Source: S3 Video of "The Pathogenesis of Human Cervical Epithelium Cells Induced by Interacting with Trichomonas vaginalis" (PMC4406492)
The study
The authors grow the parasite Trichomonas vaginalis, a flagellated protozoan, together with human cervical epithelial cells (line Z172) in a shared medium (DMEM and YI-S, 2:1) to which both were adapted beforehand. They follow the host cells by time-lapse microscopy, and also measure viability, cell cycle and gene expression.

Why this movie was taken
It is one of six time-lapse movies of Z172 cells in co-culture, available as pairs of transmitted-light (Nomarski) and GFP-actin fluorescence movies. This is a Nomarski (differential interference contrast) one: a single grey panel with no colour marker. In the related figures the host cells were transfected with pAcGFP1-Actin, but that signal is not shown here. The related figures used 10 parasites per host cell, with an image every 30 min, and co-culture was followed for about 10 h; whether exactly these settings apply to this movie is not stated. No clock or scale bar is visible in the first and last frames; the file repeats many frames.

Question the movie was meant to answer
Does the appearance of cervical epithelial cells change during co-culture with the parasite, and if so, how?

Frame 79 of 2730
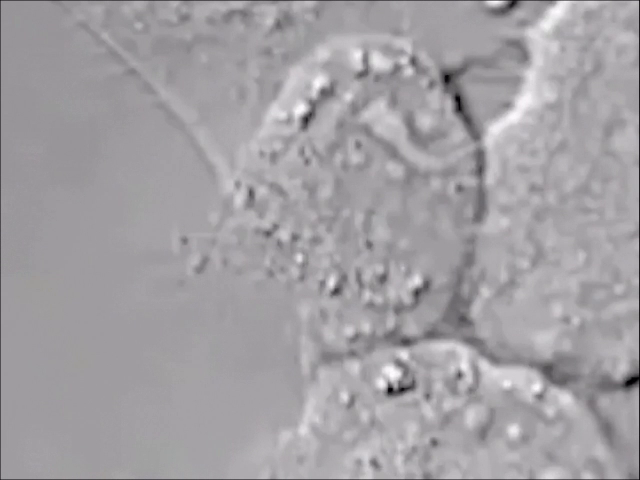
The host side of this system is a small group of Z172 cervical epithelial cells, which hold their flat shape through an actin cortex, adhesions to the substrate and contacts with neighbours. The other partner, *Trichomonas vaginalis*, is known from other work to swim by flagella, turn amoeboid when it attaches to epithelium, and release proteases and pore-forming proteins. The experiment asks whether sharing the medium with it changes host cell form. Because Nomarski contrast reports gradients in optical path, it shows cell margins, organelles and surface folds, but not actin itself.

At this point the host cells look attached and structurally intact. The central cell abuts its neighbours along narrow borders, and fine strands span the gap to the cell beside it, either filopodia or retraction fibres. A thin, straight margin runs from its free side to a thinly spread region, probably an edge held under tension. Its cytoplasm carries many granules and vesicles, probably lysosomes, endosomes or lipid droplets, around a smoother area that may hold the nucleus. A curved ridge near its upper edge is probably a surface fold or ruffle. The cells show no obvious blebbing or general rounding, and I cannot identify a parasite with confidence, so contact has yet to be shown.

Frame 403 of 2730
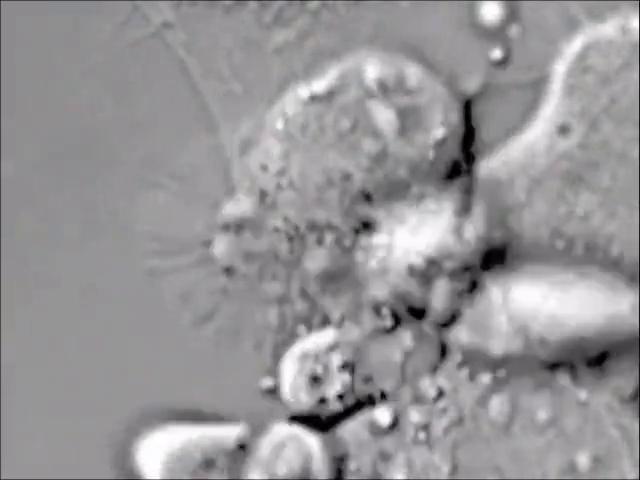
The parasite now reaches the host cells and works its way in between them. Before any is in view, the central epithelial cell spreads a thin, faintly ribbed lamella over the cell-free side. Compact granular cells then arrive from that side. One carries fine filaments beside a small knob at its tapered end, most likely flagella, which supports *T. vaginalis*. Another settles where the central and lower epithelial cells meet, then sends a smooth, granule-poor lobe along their border, as actin-driven amoeboid spreading would. Taller cells later gather over the neighbouring junctions.

The central cell reverses its spreading as the first visitor touches. Its lamella draws back, leaving radiating retraction fibres anchored to the substrate, its lower flank parts from the lower host, the rest becomes more domed, and late on small bulges, probably blebs, bud near the settled visitor. Actomyosin contraction outpacing weakened adhesion would produce this; in HeLa cells the parasite removes focal adhesions and opens gaps between cells (PMC9696988). The timing fits contact or secreted factors, but it is a single event and ordinary motility remains possible. The thick bright mass over its lower part could be an overlying parasite or bunched host cytoplasm; lysis is not shown. The lower host cell stays mostly flat.

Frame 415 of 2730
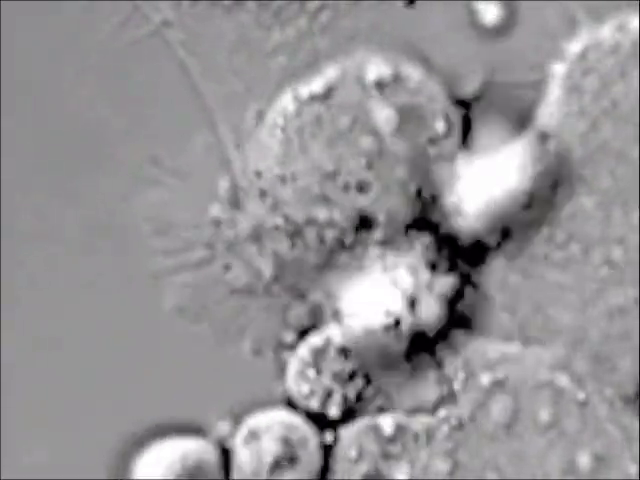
The tall cells, probably *T. vaginalis*, are crawling over the epithelium rather than staying at one attachment site. The one over the junction of the right and lower host cells rounds up from an elongated form, then moves onto the central cell's lower flank, trailing a lumpy rear. Another shuttles between the central cell and its right neighbour, stretching along the border and shortening again. Such reshaping suggests actin-driven amoeboid movement with brief, renewable adhesions.

This movement clarifies the earlier thick mass: as it shifts away, flat granular host cytoplasm reappears below, so it was most likely an overlying cell, not bunched host material. The settled granular cell keeps its place while its smooth lobe reshapes and becomes partly covered.

The hosts change far less. The central cell keeps its dome and anchored fibres, and small bulges on its free flank subside. The right and lower cells stay spread where visitors have passed, so contact here causes no immediate collapse. The dark bands beneath the tall cells are probably Nomarski shading, not proven gaps.

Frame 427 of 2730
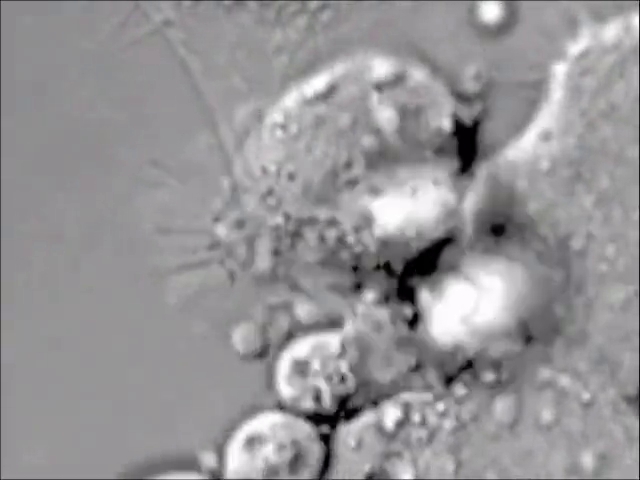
The probable *T. vaginalis* cells keep crossing host borders, trading one epithelial surface for another. The visitor between the central and right host cells moves fully onto the central cell. The one on the central cell's lower flank stretches toward the right cell, then gathers itself there as a tall, cleft mass, either one folded cell or two pressed together. This extend-then-gather sequence fits amoeboid crawling with quick adhesion turnover. The settled granular cell remains at the junction, its lobe uncovered again.

The vacated right cell shows a continuous, curved margin, so the passage left no visible rupture. Most dark bands shift with the visitors, supporting shading, but the slit at the central cell's upper right border lengthens after the visitor leaves and may be partly a real gap.

On the central cell's free flank, rounded bulges appear and persist, probably blebs where the cortex loosens from the membrane, though shed vesicles are possible. Its fibres stay anchored and its dome holds, so this looks like local surface disturbance, not collapse.

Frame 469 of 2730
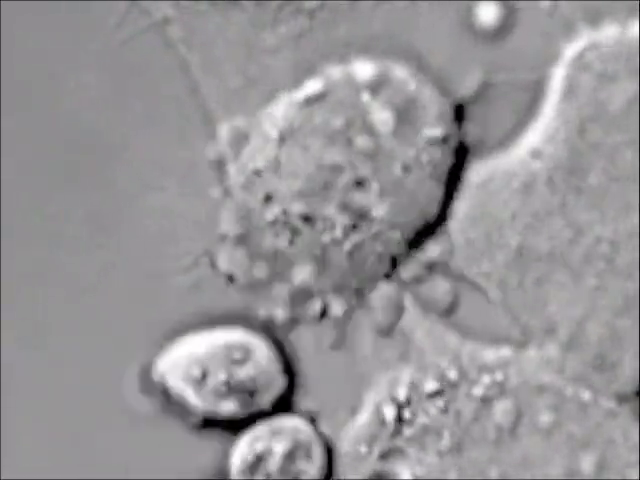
The settled probable *T. vaginalis* reverses its spreading and leaves the junction. With the tall visitors briefly away, its granule-poor lobe fans out to where the three host cells meet, then shrinks stepwise into a compact, granular body. By the last step the site is empty. The oval cell now nearby is probably this one, released. Such withdrawal implies reversible adhesion, and it exposes a smooth gap between the hosts. The paired actin movie of this field shows almost no host label in that gap, although host cytoplasm filled it before the parasites came, so the hosts have really drawn apart. The parasite may have opened this gap, or simply filled it as they withdrew.

The central host cell now goes beyond local surface disturbance, revising my last note. Its lower and free flanks are ringed by rounded bulges, probably blebs, which contractility straining a weakened cortex would explain. Its radiating fibres become hard to see, but the actin label still reaches as far over the free side, so a thin, anchored edge remains. Its border with the right cell stays dark without visitors, indicating a steep edge or a real gap. The right and lower cells remain spread, so the response is uneven; lysis is not shown.

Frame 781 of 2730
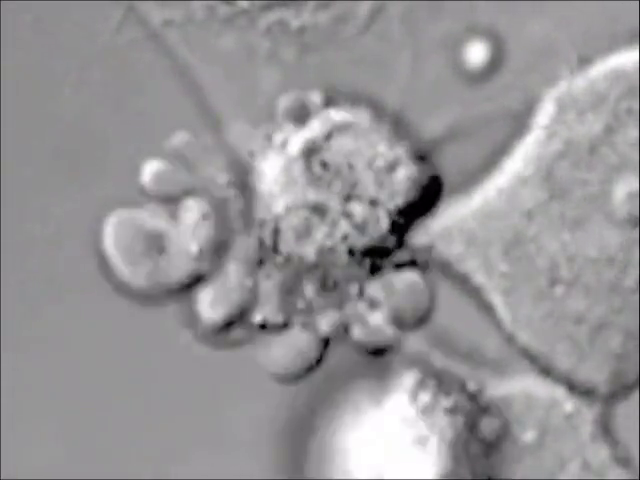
The central epithelial cell is now collapsing. Its granular body shrinks steadily into a compact, steep mound, while its free and lower flanks throw out smooth blebs, the largest of which grow bigger with time. These lobes swell, vanish and are replaced from one moment to the next. Such turnover suggests that actomyosin still pressurises the cytoplasm, pushing membrane out where the cortex has torn or detached, and then partly rebuilds. Under the blebs a thin, ribbed edge still holds the free side, so adhesion is only partly lost. Prolonged blebbing with shrinkage fits an apoptosis-like death, although necrotic swelling may add to the largest lobes and Nomarski cannot separate them.

The parasites leave the central cell early, and one lingers only at the free edge of the lower host before it too goes. The collapse continues, so continuous visible contact is not needed. Secreted factors, earlier damage or an already committed death programme could each sustain it.

The right cell also changes: its lower margin draws back and a gap opens along its border with the lower cell, revising my view that these neighbours were unaffected. It stays smooth and largely spread. The tall, defocused mass now at the lower cell is a new visitor, since that host lay flat just before.

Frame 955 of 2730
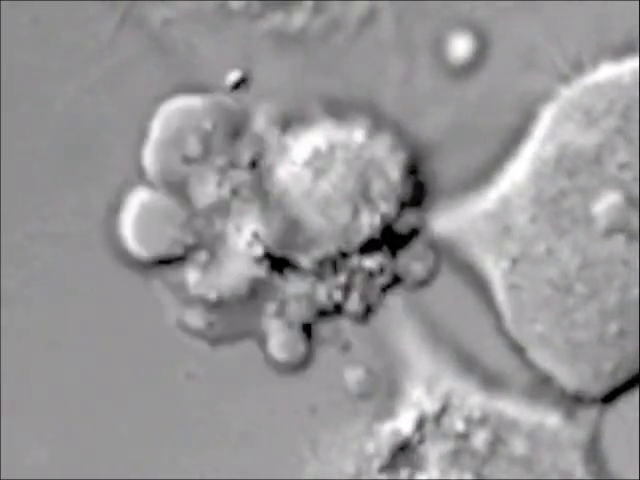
The central epithelial cell has moved from shrinking to prolonged blebbing. Its granular mound hardly gets smaller, while lobes on the free and lower flanks swell, subside and bulge out again elsewhere. For much of this time a thin, creased sheet lies on the free side beneath the lobes, probably the last adherent lamella, or blebs that have flattened. The turnover of lobes argues that actomyosin and energy supply still work, so the cell is probably dying in an apoptosis-like way and has not simply burst. Small spheres lie apart in the gap beside it late on, perhaps shed blebs, though drifting particles are possible.

The cell is also losing anchorage: the straight tensed margin on its upper free side fades almost completely, as if it had detached or slackened. The right cell stays smooth and spread, with a tapered tip still reaching the central cell.

The tall visitor leaves the lower cell at once, uncovering granular, spread host cytoplasm. Another probable parasite crosses the lower cell and stretches along its border with the right cell, then leaves without visible rupture there. Visits remain brief while blebbing continues, supporting a self-sustaining host response or diffusible factors.

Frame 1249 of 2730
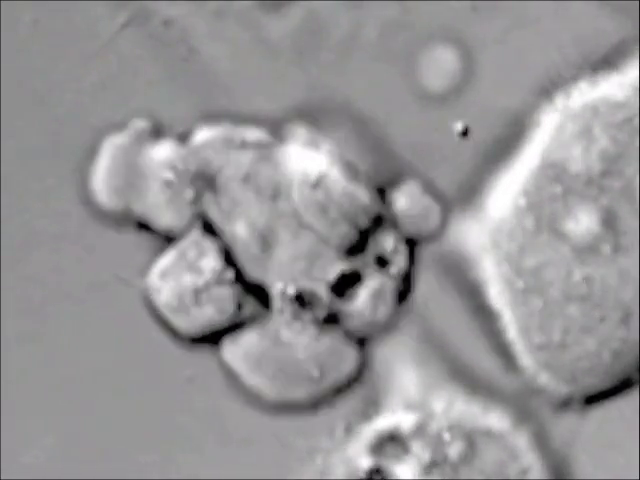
A probable *T. vaginalis* cell now docks on the dying central epithelial cell and stays. It arrives angular on the free side, rounds up, then presses against that flank. Whip-like filaments, longer and clearer than those seen earlier, trail from it and are almost certainly flagella. In the paired actin movie it carries almost none of the host label, so it is not a lobe of the central cell. Since collapse came earlier, it may exploit a weakened host instead of starting the damage; feeding is not shown.

The central cell keeps blebbing, with large smooth lobes still reshaping and being replaced, so cortical contractility probably persists. Its steep mound flattens and an oval outline shows inside, probably an unfragmented nucleus. Round vacuole-like compartments persist along its lower flank. Swollen endosomes or lysosomes, or failing ion and water control, could produce them, so death may mix apoptotic and necrotic features.

The neighbours now respond too. The right cell's tapered tip shortens and its margins steepen, while the lower cell draws in, rounds and shows similar cavities late on. I see no rupture in either.

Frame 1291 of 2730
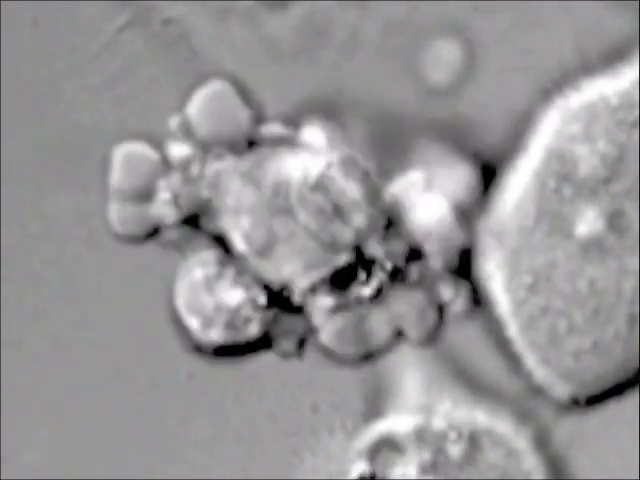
The dying central epithelial cell now blebs around almost its whole perimeter. The large lobe on its lower flank pulls back and breaks up into several smaller ones, while new lobes rise and subside along the upper and free flanks. Such turnover still suggests a contracting, repairing cortex, with weak points now more widespread. The granular core and its oval, probably nuclear, outline stay in place, so neither lysis nor fragmentation of the core is evident.

The dark compartments on the lower flank lose their dividing strands and join into an open cleft. Some were therefore probably spaces trapped between blebs and cell body, which weakens my earlier vacuole reading.

The docked *T. vaginalis* keeps its place while rounding. Another probable parasite travels along the right cell's upper margin and pushes into the space between that cell and the dying one, where it stands as a tall mass. The right cell's tapered tip is then blunted or hidden; its body stays spread and unruptured. This late arrival may explore or exploit the damaged host, but feeding is not shown.

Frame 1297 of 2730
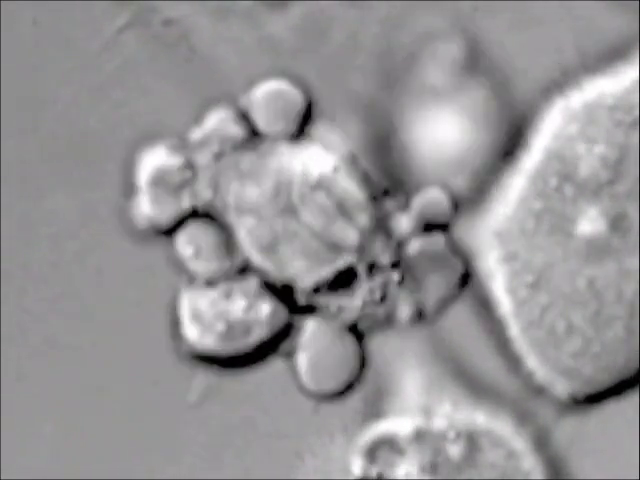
The dying central epithelial cell keeps remodelling its surface around a stable core. The joined lobes on its lower flank give way to one smooth, rounded bleb, while two lobes now stand out on the side facing the right cell, and the blebs along the upper and free flanks are rearranged. Pressure is probably still escaping through changing weak points in the cortex, with actomyosin retracting some lobes as others fill. The core and its oval, probably nuclear, outline persist, so neither lysis nor fragmentation of the core is shown. The dark cleft beneath the core is partly bridged again, which fits spaces between blebs better than vacuoles.

The probable parasite between the hosts stays only briefly: that site is cleared, and a tall, defocused mass now lies above it, either the same cell lifting away or another arriving. The right cell's exposed tip is short and blunt, but unruptured. The docked *T. vaginalis* stays, broadening against the host, with a faint filament nearby, possibly a flagellum.

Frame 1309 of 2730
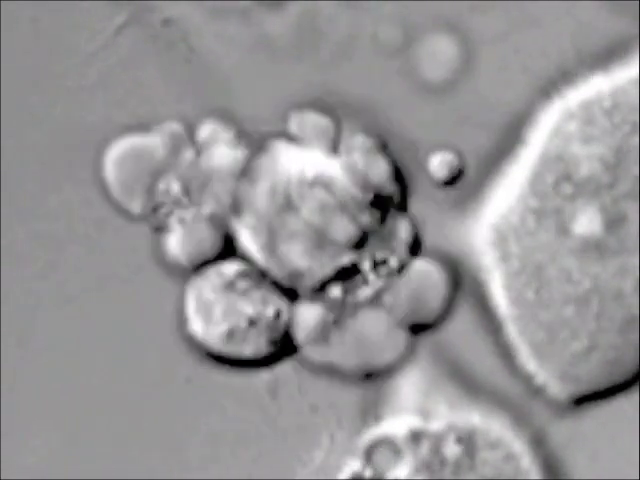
The dying central epithelial cell keeps trading blebs around a core of nearly constant size. A large lobe swells on its upper flank toward the right cell, then gives way to smaller ones. The single bleb on its lower flank shrinks and is replaced by a broad cluster, while another lobe fills on the free side. Pressure and cortical contraction probably still drive this. Granules now lie among the free-side lobes, so organelles may be entering them. The oval, probably nuclear, outline blurs, but I see no clear fragmentation.

The docked probable *T. vaginalis* is active: it sends a thin, smooth apron under the host's lower flank, then withdraws it and rounds up, as reversible amoeboid spreading would. Another probable parasite stretches between the central and lower hosts only briefly, and the defocused mass near the right cell departs.

A small separate sphere appears between the central and right cells and stays there, perhaps a shed bleb or a settled particle. The right cell is unchanged; the lower keeps its cavities.

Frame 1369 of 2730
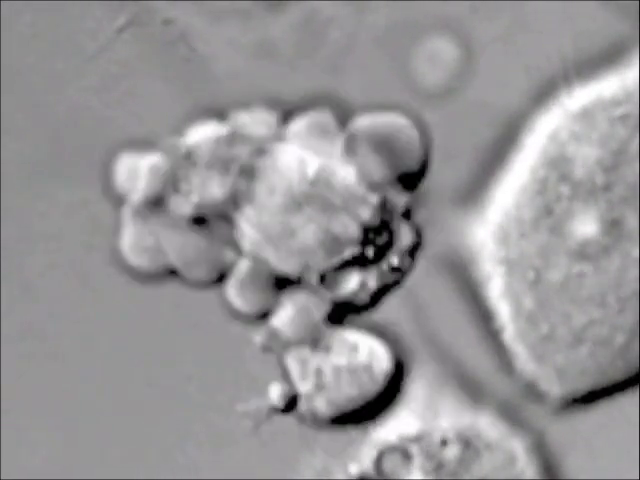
The docked probable *T. vaginalis* is now crawling along the dying cell instead of holding one site. It leaves the free side, passes under the lower flank, stretches into a long body reaching the lower host's edge, then rounds up again between the two hosts. Actin-driven protrusion with renewable adhesion would explain this. Fine filaments, probably flagella, project at its trailing end, where a small sphere moves with it, perhaps a knob of the parasite itself, as on an earlier arrival. Host blebs press against it and one still links it to the dying cell, so it may be tugging at or sampling membrane. Phagocytosis of host material is known from other work, but I see no engulfment.

The central cell keeps blebbing: its broad lower cluster collapses early, while lobes facing the right cell repeatedly fill and retract. Pressure and cortical contractility therefore probably persist. The core keeps its size, although its presumed nuclear outline is no longer distinct.

The isolated sphere beside the right cell drifts down through the gap between the hosts and out past the parasite, as a free bleb or particle would. The neighbours change little.

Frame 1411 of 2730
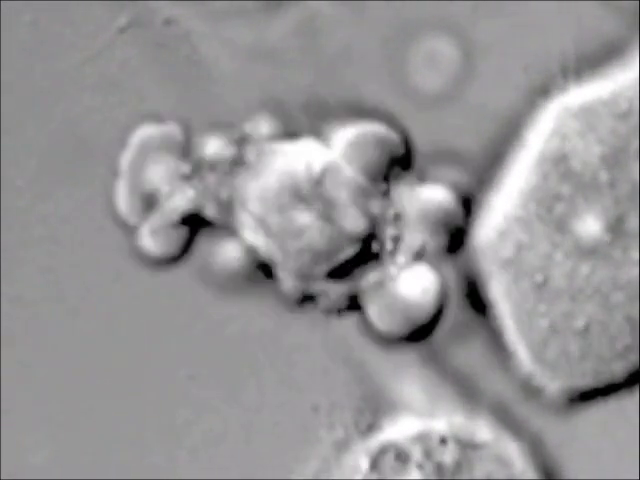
The probable *T. vaginalis* between the dying cell and the lower host loosens its hold without leaving the area. It changes from angular to a smooth oval, then draws into a teardrop whose fine tip still reaches the dying cell, as a last adhesion or a flagellum might. It next appears angular on the free side of the lower flank, against the host's blebs, with a small sphere at its far end. A similar lumpy, elongated cell with such a sphere then lies between the dying and right cells, so this is probably one parasite moving quickly around the host. It is soon gone: the bright round body left there is probably a host bleb, because host actin label bulges out at the same place. I see no engulfment.

The central cell's free-side lobes first swell and spread apart, then shrink into a crumpled, folded piece joined to the core by a granular neck. The cortex is probably still contracting there, and this part could be starting to separate, though it remains attached. The core keeps its size, without visible lysis. The right cell's margin is unbroken after this contact, and the lower cell keeps its cavities.

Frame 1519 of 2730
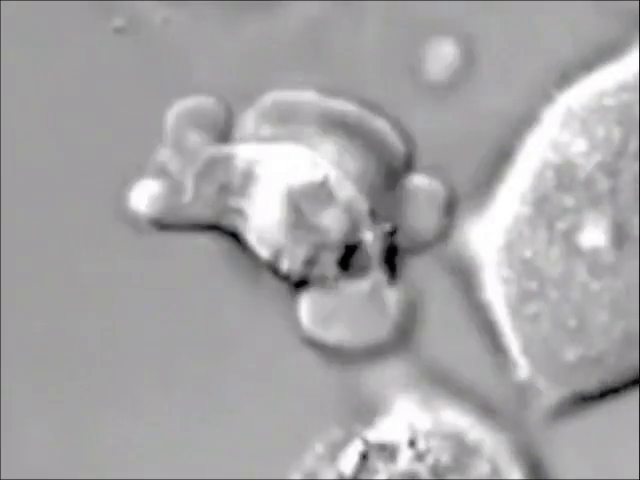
The dying central epithelial cell is still blebbing, and its protrusions change from clustered to broader and fewer. The crumpled free-side piece did not pinch off, weakening my earlier hint of separation: it refills, an oval lobe swells beside it and then disappears, while the granular neck holds. On the other flanks, a wide smooth sheet finally stands above and one large lobe below. Retraction implies that some cortex still contracts, but these larger, granule-poor lobes could mean it repairs membrane less well, or that the cell is taking up water.

The core looks angular only at the very end, in the same single step in which the whole field brightens and every cell sharpens differently. The recording was probably adjusted or interrupted there, so this shape, the wide sheet and the more crumpled look of the lower host's cavities cannot be read as a gradual collapse.

The right cell's pointed tip, hidden while the last visitor lay beside it, is exposed again and holds its position, so this host is stable here. A parasite briefly shows beyond the lower host, and none stays docked. Continuing damage again needs no sustained visible contact.

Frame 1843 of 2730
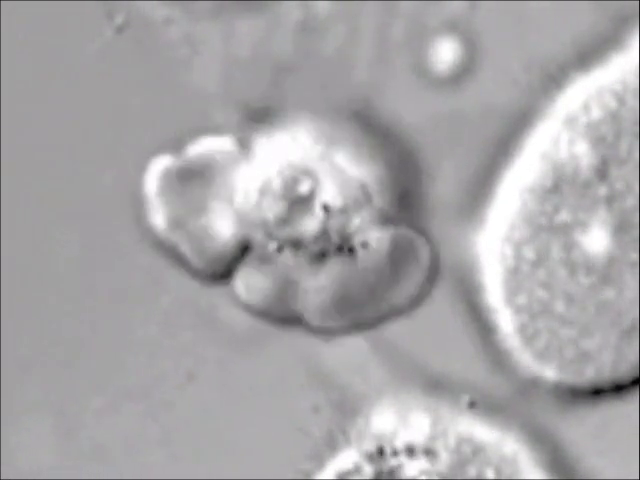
The dying central epithelial cell is still blebbing, and its lobes keep changing place and size. Broad sheets give way to small clustered blebs, then two large smooth lobes rise on the upper flank, and these are replaced by swellings on the free and lower sides. Because clusters return between the large lobes, the cell has not steadily lost membrane repair as I suggested; some actomyosin contraction and cortical rebuilding probably persist. In the paired actin movie, bright arcs flank a single dark, round, probably nuclear area at this stage, so actin is still being concentrated there. The core is rounded and mottled, without visible lysis. Dark granules now collect along its lower side as the clefts close, perhaps condensed organelles or small vacuoles.

The right cell loses its lower corner early and then its pointed tip blunts, leaving a smoother, rounder margin. It is probably releasing its remaining anchors while its membrane stays intact. The lower host's crumpled cavities become small dark spots, so they shrink or collapse. A speckled body briefly on the free side of the central cell carries host actin label, so it is probably a granule-filled bleb and not a parasite; sustained docking is not evident.

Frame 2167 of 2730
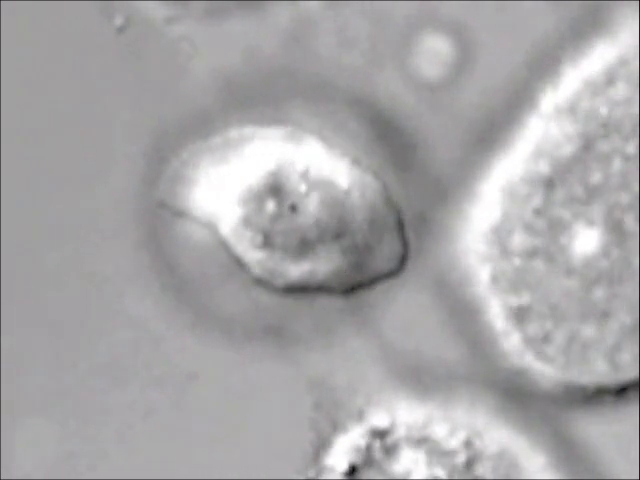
The central epithelial cell stops its prolonged blebbing. Large lobes still swell and swap places until late: a wide sheet balloons over the lower flank, then a dome over the upper one, then a last rounded lobe below subsides and the cell has a smooth, tapered outline. Two opposite states could produce this: the cortex may have reattached to the membrane as contractility eased, or the cell may have run out of energy to drive blebs. In the paired actin movie the bright arcs around the core give way to an even label, so concentrated actin is lost as blebbing ends. A faint rim around the cell could be a respreading lamella, a water-filled membrane balloon or optical halo, so my calling it "dying" was premature. An oval region with a bright spot, probably nucleus and nucleolus, stays unfragmented, which weakens the apoptosis-like reading.

Granular, spindle-shaped probable *T. vaginalis* pass twice, one above the cell with fine filaments likely to be flagella, the other lying along the upper flank briefly; a tall body then stands beside the right cell. The largest lobes follow this last contact and blebbing ends soon after, so the visit came before the stop, though one coincidence cannot show cause. The lower host's cavities become coarse and dark again, reversing their shrinkage; the right host stays smooth and intact.

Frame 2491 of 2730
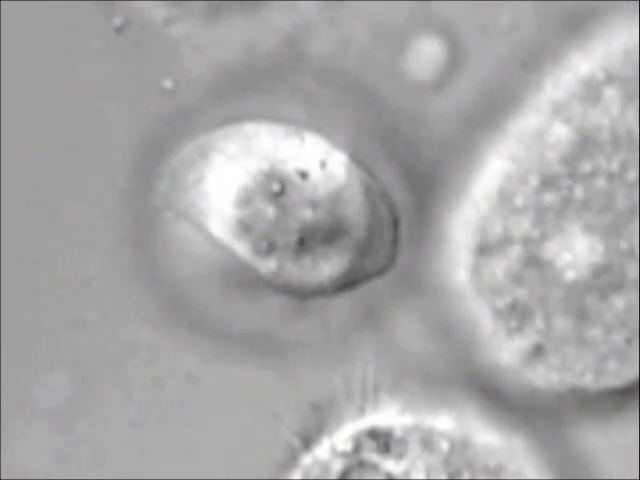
The central epithelial cell stays quiet: apart from brief scalloping of its margin early on, no large bleb returns. Its granules keep changing position, so the cytoplasm remains fluid, but this could be organelle transport or simple Brownian motion and does not prove viability. Facing the right cell, a smooth, granule-poor rim becomes distinct from the rounded granular core. Its angular, persistent edge suggests cortical tension or a remaining anchor, perhaps a small respread lamella, although detached membrane is possible. Recovery and energy loss thus remain unresolved, with no visible lysis. The right and lower cells have similar dark surrounds, so the faint wide halo is probably largely optical.

The lower host shifts toward the cell-free side while its upper edge draws back, exposing fine straight strands, probably retraction fibres still anchored; filopodia are possible. Its cavities become more rounded, perhaps swollen vacuoles. The right cell stays smooth and unruptured. I see no docked parasite, so this quiet state needs no sustained visible contact.

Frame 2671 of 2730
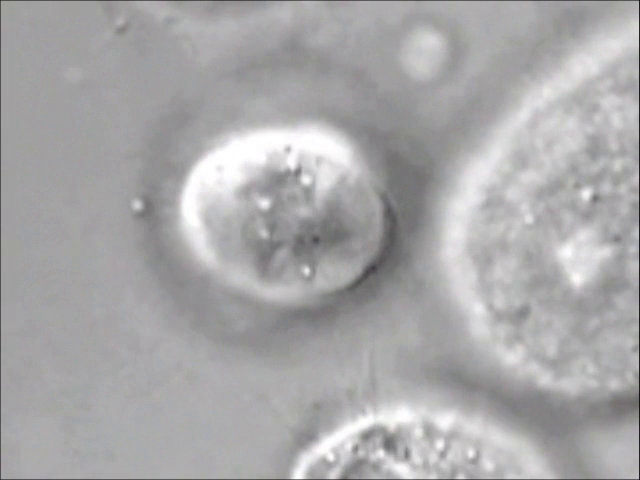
The central epithelial cell settles into a smooth, compact oval, so its earlier angular shape was not stable. Its tapered free-side extension is mostly drawn in first; the granule-poor rim facing the right cell then narrows more gradually to a thin edge, as the cell body comes to fill most of the outline. Even cortical tension closing over a surface with few anchors left would produce this, with the rim either a small lamella withdrawn or loose membrane taken back. A passive, energy-poor cell rounding up would look similar. Overall length does not increase, which argues against marked osmotic swelling, and no blebs or lysis appear.

Granules still shift inside, so the cytoplasm stays fluid, but viability remains undecided. Small spheres around the cell change place freely, probably drifting particles, with no visible shedding.

The right cell stays smooth and intact. The lower host keeps a large cavity and its fine strands, so some anchorage probably persists. No parasite is docked.

